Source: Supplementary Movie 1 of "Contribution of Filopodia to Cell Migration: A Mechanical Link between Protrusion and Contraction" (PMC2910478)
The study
The authors film live B16F1 mouse melanoma cells expressing fluorescently tagged actin and actin-binding proteins, and ask how filopodia behave during cell migration. They use "filopodia" collectively for peripheral actin bundles: those embedded in the lamellipodium (the thin actin-rich sheet at the cell front), those projecting beyond its edge, and retraction fibres.

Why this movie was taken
It is part of the basic description of filopodia in a moving cell. A B16F1 cell transiently transfected with mCherry-actin migrates randomly on a surface coated with 5 µg/ml laminin, at 37°C, with no drug treatment. Single greyscale panel, labelled mCherry-actin in the first frame; brighter means more tagged actin. Widefield fluorescence, 100× oil objective, one image every 30 s; the 42 frames would span about 20 min if none were dropped. No clock or scale bar is visible in the two frames checked. The field of view is fixed.

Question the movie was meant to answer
How do the leading edge, the filopodia and the cell body each behave over time in a migrating cell, and how do their movements relate to one another?

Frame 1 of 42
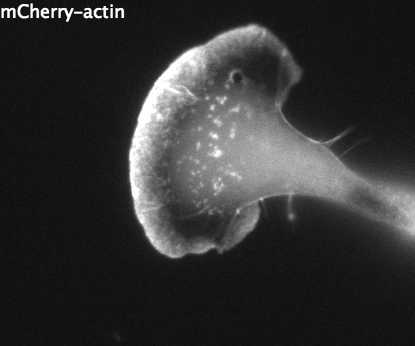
This B16F1 melanoma cell is polarised for crawling, with a broad fan-shaped front whose thick anterior cytoplasm, called the body here, narrows into a neck. The neck brightens again at the edge of the field, so a second thick mass may trail there, perhaps with the nucleus: a similarly shaped cell in another movie of this study shows its nucleus as a dark disc in such a trailing mass. In such cells, Arp2/3-nucleated actin assembles just under the front membrane and pushes it outward, while the network flows rearward and is disassembled; adhesions to laminin turn that assembly into advance, and myosin contraction helps bring the rear along. Filopodia are bundles of parallel filaments that elongate at their tips, and the movie asks whether they, the edge and the body move together or independently.

The front holds a dense lamellipodium: mCherry-actin is strongest in a crescent along the convex edge and drops sharply behind it, as expected if assembly is concentrated there. A few bundles are embedded in this sheet, some lying oblique to the edge, and hardly any project beyond it. Thin fibres extend from the concave flanks near the neck, probably retraction fibres left attached as the membrane withdrew. Actin puncta between lamellipodium and body could be endocytic or adhesion-related sites, and the actin-rimmed dark circle is probably a macropinosome; actin alone cannot settle either. The shape predicts travel toward the convex front, but one frame cannot show motion.

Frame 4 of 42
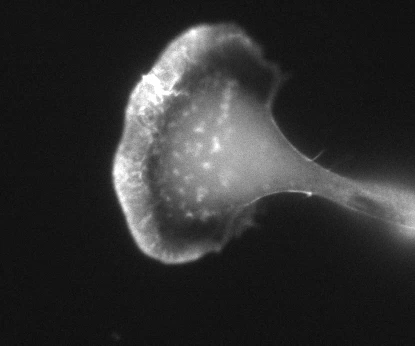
The cell is now crawling toward its convex front, confirming the predicted direction: over about 1.5 min the leading edge advances while both rear flanks of the fan withdraw and the neck's concave margins draw in. Protrusion is uneven, leaving a shallow indentation between two advancing sectors, so actin assembly or adhesion probably varies locally along the edge.

The oblique bundle in the upper front keeps its outer end at the advancing edge while its inner end shifts forward only slightly. It therefore lengthens modestly, probably by tip assembly, then thickens, branches and protrudes slightly; neighbouring bundles merging, or the sheet folding into a ruffle, could explain this thickening.

Flank fibres shorten as the margin recedes, and the bright-tipped one folds against the neck within one frame, suggesting it lost its anchorage. The brightest central actin cluster barely moves as the front advances, so it may be held at the substrate. The actin-rimmed circle disappears, but slight defocus prevents reading that, or the blurring puncta, as disassembly.

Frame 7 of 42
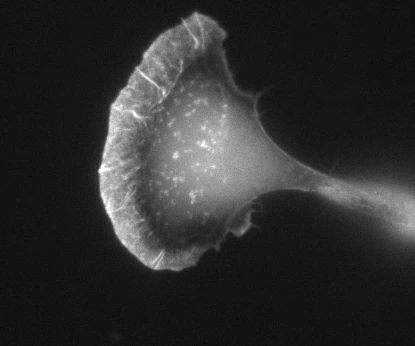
The cell keeps crawling, and its lamellipodium stays about equally deep as the edge advances, so actin disassembly at its rear probably keeps pace with assembly at the front. The front indentation largely fills in, so the lagging sector has caught up, while the upper rear flank withdraws strongly and leaves a short fibre behind. The lower flank changes much less.

The thick, branched actin structure resolves into one thin, straight bundle. It was already narrowing while focus was still poor, which favours a relaxing ruffle or bundles consolidating over lasting thickening. Its outer end stays at the advancing edge, while its inner end swings and briefly bends along the lamellipodium base, as expected if rearward flow or contraction pulls on it. A second, kinked bundle forms near the former indentation, and a short one at the lower front lengthens.

Sharper focus shows that actin puncta persist behind the front and exaggerates the apparent gain in fine ribs. The actin-rimmed circle has not reappeared.

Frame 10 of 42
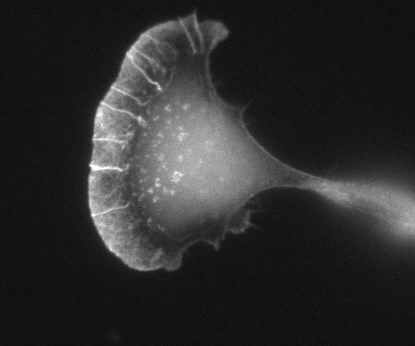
The leading edge keeps advancing while its actin is reorganised into discrete embedded bundles, several of which now span the lamellipodium from edge to base. At mid-front, one starts as a short wedge at the membrane, crosses the sheet within about a minute, then brightens. Just above it, a diffuse actin-rich patch precedes a thin bundle, suggesting that network filaments converge and become crosslinked, although a collapsing ruffle is possible.

Outer ends travel with the edge while most inner ends stay nearly fixed to the substrate, so bundles lengthen mainly forward, probably by tip assembly, and barely project. Not all persist: the short lower-front bundles blur into a patch.

Behind the front, the central actin cluster fades roughly in place as others appear closer to the lamellipodium, so puncta seem to be replaced rather than carried, though body haze may hide some. The body's glow moves forward and both flanks withdraw, the upper one leaving a hooked lobe; the spiky lower-flank patch stays put, probably still adherent.

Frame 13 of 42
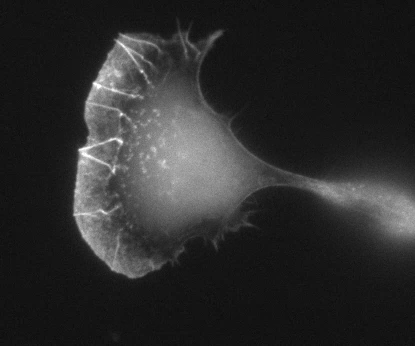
The front keeps advancing while its bundles are reorganised sideways, so they move with the edge but also along it. At mid-front, two neighbouring bundles draw their outer ends together step by step until they meet at one bright point, while their inner ends stay apart, linked by transverse actin at the lamellipodium base. Lateral drift followed by crosslinking probably joins them. Midway, the upper one briefly breaks up beside a bright streak parallel to the edge, perhaps a fold or contractile actin; the membrane lags next to it.

Unlike before, several inner ends shift forward and kink as the base advances, so they are not fixed to the substrate; compression or myosin pulling could bend them. A new bundle at the lower front lengthens inward from a short stub at the edge.

On the upper flank, the membrane withdraws past two embedded bundles, whose tips hold position or recede slightly. They become projecting fibres mainly by edge retraction, not outgrowth. The lobe beside them thins to a spike.

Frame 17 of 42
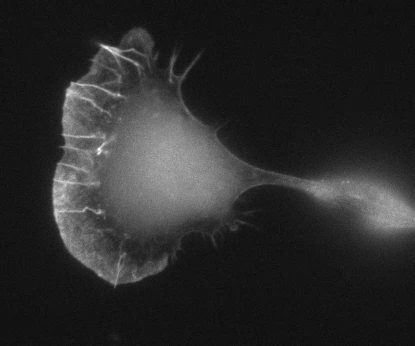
The front keeps advancing while its bundles turn over, so the array outlasts its individual members. The two joined mid-front bundles first zip together from the membrane inward, forming a Y with a shared stem, as expected from crosslinking. Their junction then moves rearward relative to the fixed field while their inner ends creep forward. The lower arm buckles, both arms detach, and a compact bright remnant is left at the lamellipodium base. Rearward flow meeting the advancing base, perhaps with myosin pulling, would crumple and break them this way; in fibroblasts, drifting bundles also fuse, buckle and break (PMC7296148).

New bundles replace them: one grows inward from a stub at the edge, and two below emerge where there were only faint, diffuse ribs.

The upper front advances less, so the tips of its converging bundles now project. Behind them swells a dim rounded lobe, possibly a bleb or small ruffle. The upper-flank fibres retract and lean together. The body's glow moves forward as the puncta vanish, either disassembled or hidden by haze. Behind it the neck stays thin while a thick rear mass moves up into view, so front, body and rear are all still travelling forward.

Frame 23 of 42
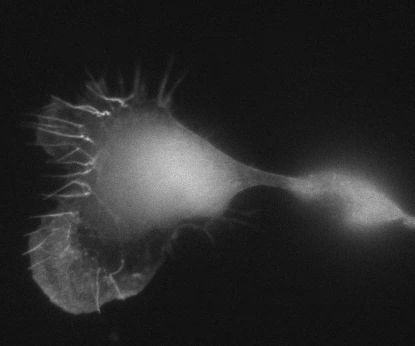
Lamellipodial protrusion is now splitting into separate sectors, and the body's cytoplasm turns back at the same time. The front first advances broadly, then over the last 1.5 min or so its middle sheet withdraws while the lower lobe keeps advancing. At nearly the same moment the body's glow, which had followed the front, begins to shift tailward and brighten. Arp2/3-driven assembly or adhesion has probably failed locally, so steering may shift toward the lower lobe; contraction may be drawing cytoplasm back, but actin cannot show which came first.

The bundles outlast the sheet: mid-front tips roughly hold position as membrane retreats between them, making them projecting filopodia mainly by exposure. Higher up, several tips continue forward beyond a nearly stalled edge, suggesting real outgrowth, so filopodia and lamellipodium are partly uncoupled. Bundles crowded at mid-front rearrange into a loop joined at both ends, while new oblique bundles appear in the lower lobe.

One bundle trails a thin fibre beneath the body whose far end stays fixed to the substrate, perhaps filopodial actin entering a contractile array. The upper flank withdraws strongly, its lobe collapsing to a spike, which favours a retracting sheet over a bleb. The rear bulge still moves forward, its tapered end entering view, so the two thick masses now approach each other.

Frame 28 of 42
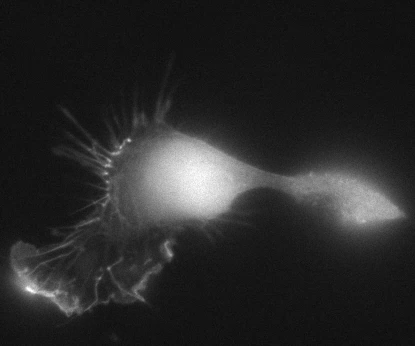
The cell has lost its broad front: over about 2.5 min the upper and middle lamellipodium collapses to the body margin, leaving an array of projecting bundles. Most outer ends there hold or recede while the membrane withdraws farther, so exposure explains them better than outgrowth; they now resemble retraction fibres. Their bright inner ends move rearward and crowd along the body margin, where faint transverse arcs appear, probably contractile actomyosin. The loop is squeezed nearly shut.

The lower lobe first advances, supporting the suggested shift in steering. There, a kinked bundle roughly doubles its outer arm within a minute, its tip passing beyond the margin while the kink stays put, so this filopodium does grow out. Meanwhile a bright actin patch flares inside the lobe, perhaps a dorsal ruffle. About 1.5 min later the sheet thins and its margin becomes bright and crumpled, and the defocused glow at its tip suggests ruffling upward as adhesion fails. A small rounded sheet then reappears there, so protrusion has not ended.

The body keeps moving away from the front: its glow shifts tailward and brightens as its front margin retreats, consistent with cytoplasm being drawn into a rounder, thicker mass. The tail end retracts, though the neck and rear bulge hardly move. Edge, bundles and body are therefore moving semi-independently.

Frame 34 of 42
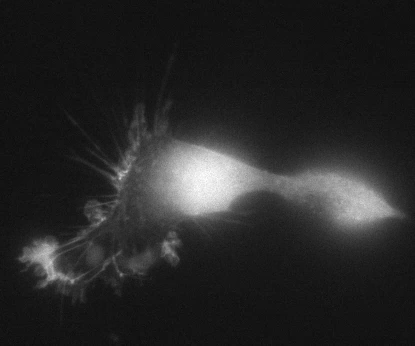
The cell has switched from net advance to stalled, fragmented protrusion, so the earlier suggestion that the lower lobe would take over steering has not held. Over about 3 min the lobe's margin pulls inward and crumples, leaving a thin retraction fibre and a fringe of short ones.

Actin assembly continues locally. Small rounded sheets emerge at the lobe tip, along its lower margin, between upper bundles and where lobe meets body, then mostly fold into bright rosettes or shrink within a minute or two. They probably form by Arp2/3-driven assembly but ruffle because they fail to adhere. Soft round glows brighten inside the lobe, perhaps dorsal ruffles or large vesicles.

The kinked bundle's outer arm shortens as the margin withdraws, while its other arm straightens, suggesting tension. Upper filopodia thin and dim as their inner ends draw together and rearward with the body margin, probably by contraction. The body's glow still creeps tailward, more slowly than before, while the rear bulge inches forward. The tail end tapers to a thin fibre whose tip holds, so the cell is shortening around fixed ends, not crawling back.

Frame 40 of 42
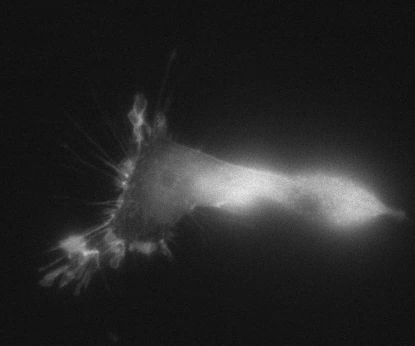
The body keeps moving away from the old front, and now faster. Over the last minute or so its bright, thick mass shifts sharply tailward, leaving a dimmer, thinner front, and the neck widens as its lower concavity fills. Because outline and glow change together, cytoplasm is probably being driven or pulled through the neck by actomyosin contraction. The rear bulge does not retreat with it but creeps forward, and the tail tip holds, so the two thick masses are converging: this is redistribution, not reversed crawling.

Filopodia do not follow: most upper outer ends stay nearly in place, supporting semi-independent motion and probably persistent anchorage.

The lower lobe collapses toward the body, its bundles and round glows swept inward. Small sheets at its tip narrow into fingers whose outer ends stay near the old fringe, so retraction probably exposes much of their length. Among the upper bundles, a rounded sheet spreads within a minute, then folds into a bright, stalked loop: actin still assembles, but these sheets do not become a lasting front.

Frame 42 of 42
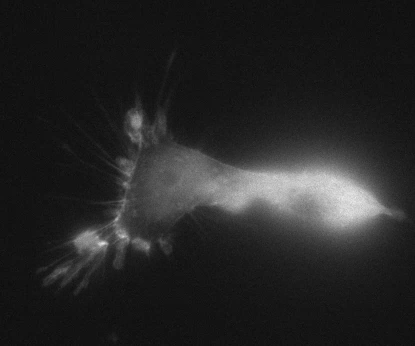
The front cytoplasm keeps draining tailward while the old front stays tethered. Within about a minute the thick, bright mass leaves the front half and merges with the rear bulge, and the upper side of the waist between them disappears. Contractile pressure probably drives this flow, although release of tension at the front could also let the cytoplasm recoil. The rear bulge itself still edges forward and the tail tip holds, so the cell has not begun crawling backward. Actin does not show the nucleus clearly; a dim patch in the rear bulge could be it, or only a thinner region.

At the lower lobe, the bright actin hub slides toward the body while the fingers' outer ends barely move. The fingers lengthen and thin from their inner side, which supports exposure by retraction over outgrowth. The upper looped sheet likewise collapses into a compact knot, leaving a thin fibre beyond it. Most upper filopodia stay in place.

Across the movie, filopodia advanced with the protruding edge but mostly stayed when it withdrew. The front cytoplasm turned back together with the middle sheet and left them behind, while the rear kept inching forward: coupled during advance, largely independent afterward.

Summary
A crawling B16F1 cell pushes its front forward by actin assembly, holds ground through adhesion, and moves its contents by contraction. Times assume no dropped frames. From 0 to about 9.5 min, a broad lamellipodium advanced steadily, the flanks withdrew, the anterior cytoplasm (the body) followed, the neck thinned and a thick rear bulge came up behind. Within the first 4.5 min, the front's fairly diffuse actin gave way to discrete embedded bundles, which travelled with the edge, drifted, merged, kinked and were replaced. At about 9.5–10 min the middle sheet and the body's glow turned back almost together, while the lower lobe advanced. By 13.5 min the upper and middle front had collapsed, exposing bundles as projecting fibres. By 16.5 min the lower lobe had crumpled too, and small sheets repeatedly formed and folded, so assembly continued but probably without lasting adhesion. The body's tailward shift slowed, then accelerated; by 20.5 min its thick mass had passed through the neck and merged with the rear bulge while many fibres and the tail tip held. Contraction probably drove this, but myosin was not imaged.

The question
The movie answers this partly. The edge advanced as a continuous sheet (frames 1–20), then split, collapsed and produced only brief local sheets (23–42). Filopodia advanced with the edge, yet also moved along it, fused and turned over (10–17). When the edge withdrew, many outer ends held, so embedded bundles became projecting or retraction fibres mainly by exposure; a few grew out (20–25). The anterior cytoplasm followed the front until about frame 20, then moved tailward, fast (20–28), slowly (28–34), and fastest at the end (38–42), without the fibres. The rear bulge instead moved forward throughout once in view, mostly before frame 22. Movements are therefore coupled during advance. Afterward filopodia part from both edge and cytoplasm, and the two thick masses converge. Which mass holds the nucleus is not shown. One cell, 30 s sampling and no adhesion, nuclear or myosin marker leave the causes open.

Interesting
1. Bundles became prominent (frame 10) minutes before the sheet failed (20–28). Network actin may be converted into bundles as protrusion weakens, or the two may be unrelated. The order is clear, though focus and bleaching affect contrast; the link is speculative. Test: image Arp2/3 and fascin across many cells, then inhibit Arp2/3 acutely.

2. Bundle inner ends kinked and broke at the lamellipodium base, leaving a bright remnant (13–17), and later crowded along the body margin near faint arcs (28). Filopodial actin may feed contractile arrays. I am confident of the kinking, but not of this fate. Test: photoactivate bundle actin alongside labelled myosin II, with and without blebbistatin.

3. The anterior cytoplasm turned back within about a frame of the middle sheet (20–21) and finally joined a rear bulge that was still edging forward (40–42). In a similarly shaped cell in another movie of this study, a nucleus-bearing rear mass trails on a neck and later catches up with a lasting lamellipodium; here the front was lost first, so cytoplasm may have flowed back to a trailing body. I am confident of the timing and convergence, but not of nuclear position or cause. Test: label the nucleus and a volume marker, inhibit myosin, and laser-cut the front fibres.

